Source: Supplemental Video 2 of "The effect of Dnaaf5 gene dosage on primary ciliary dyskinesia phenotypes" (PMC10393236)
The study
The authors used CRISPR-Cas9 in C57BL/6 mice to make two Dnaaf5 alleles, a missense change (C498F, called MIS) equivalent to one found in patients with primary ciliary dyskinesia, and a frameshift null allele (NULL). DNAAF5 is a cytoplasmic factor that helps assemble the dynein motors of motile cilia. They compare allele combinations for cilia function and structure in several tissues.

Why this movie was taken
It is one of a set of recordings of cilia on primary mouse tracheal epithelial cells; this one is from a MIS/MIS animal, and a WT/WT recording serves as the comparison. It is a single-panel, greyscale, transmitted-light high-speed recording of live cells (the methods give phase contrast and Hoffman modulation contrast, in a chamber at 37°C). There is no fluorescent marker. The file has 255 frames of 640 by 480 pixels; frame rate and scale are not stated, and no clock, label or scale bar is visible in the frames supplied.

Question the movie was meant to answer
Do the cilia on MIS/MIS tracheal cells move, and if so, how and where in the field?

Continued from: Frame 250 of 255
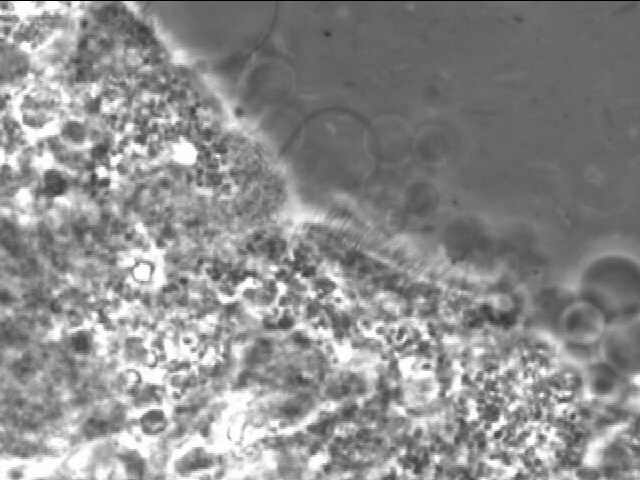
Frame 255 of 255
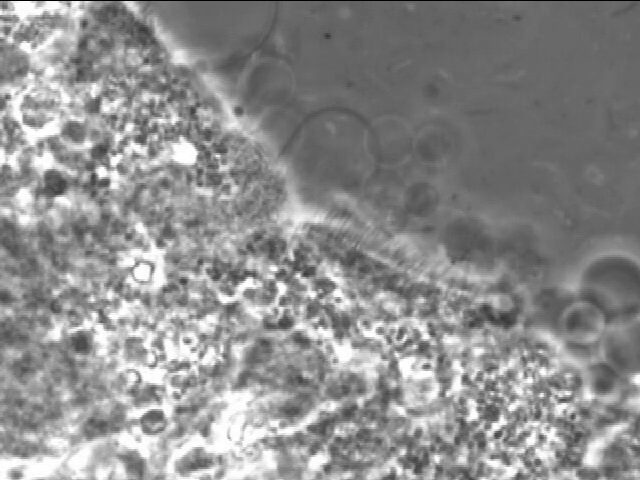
The MIS/MIS cilia end the recording as they began it, immotile: over these last six consecutive frames the brush beyond the notch keeps its tilt and spacing, with no stroke, bend or twitch. The cells behind and beside it are equally quiet: in the granule-packed cells further down the edge, granules, spheres and vacuoles hold their size and place.

In the medium, the small dark speck that had come into view near the large spheres pales and shifts slightly without being carried along the margin, probably by leaving focus, and slender debris only reorients. No ciliary current is evident.

This short interval adds little beyond consistency. The stillness still fits axonemes short of dynein arms because of C498F DNAAF5, with ATP shortage unexcluded. It also speaks only for the one focused brush, so it cannot show whether other MIS/MIS cells keep some residual beating.

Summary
Airway multiciliated cells move mucus by beating cilia, in which dynein arms slide the axoneme's microtubule doublets. DNAAF5 helps preassemble those dyneins in the cytoplasm, and its loss in people and flies removes both inner and outer arms [PMC4168999]. Here, MIS/MIS tracheal cells carry a brush of fine cilia beyond the notch in the margin, so axonemes have formed. From frame 1 to 255 (no frame rate is given, so times are in frames) the brush keeps its tilt and spacing and changes no more than the cytoplasm beneath it, with no stroke, travelling bend or twitch. From frame 88 to about 120 the whole epithelium sways very slightly with a rhythm near eight frames, but deep cytoplasm and brush move equally, so this is probably specimen vibration. Debris tumbles and wanders individually, over a slow shared drift along the margin that is no faster next to the tissue. Granules hold their places in all the cells, and border spheres hold their size. Too few assembled dynein arms is the probable cause; the arms themselves are not visible.

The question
No: the cilia in focus on these MIS/MIS cells do not visibly move anywhere along the brush. The comparison recordings show what was missing. WT/WT cilia beat along their whole margin, about once every eight frames, and in another MIS/MIS recording a patch beats about once every twelve frames. If the frame rates match, this recording spans about thirty WT beats. What motion there is lies elsewhere, as wandering debris and a slow ripple of the smooth margin's outline without a beat rhythm. The movie answers clearly for this brush but not for the genotype, since the other MIS/MIS field keeps some beating. Out-of-focus cilia, tiny tremors and strokes rarer than the recording remain untested, and ATP shortage in these cells is unexcluded.

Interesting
1. The immotile cilia share a common tilt. In Xenopus epidermis and mouse ependyma, flow from motile cilia is proposed to feed back on basal-body polarity (reviewed in PMC10933483), so the tilt could mean that some polarity is set without beating. Low confidence, because passive bending or the edge-on view could produce it. Staining basal feet and planar polarity proteins in MIS/MIS and WT/WT cells would test this.

2. The cytoplasm is as quiet as the cilia. Granules here move roughly two to three times less, relative to their neighbours, than those in the WT/WT recording, and less than in the MIS/MIS recording with a beating patch. In other cells, ATP depletion lowers particle mobility [PMC7514293], so these cells may be short of energy as well as motors. Moderately confident of the difference; the cause is a guess, because fields, cell thickness and focus differ. An ATP sensor and viability dye with granule tracking would separate these.

3. The debris slowly drifts along the margin, more than ten times slower than in the WT/WT recording, although the brush is still. The drift is no faster near the brush than farther out, so convection or beating cilia beyond the field could drive it. Meanwhile a dark particle at the smooth margin, present from frame 1 and growing darker, only jitters in place, as if tethered to membrane or mucus. Confident of the drift, unsure of its source. Added beads tracked at several distances from the tissue, with a mucin stain, would test both.

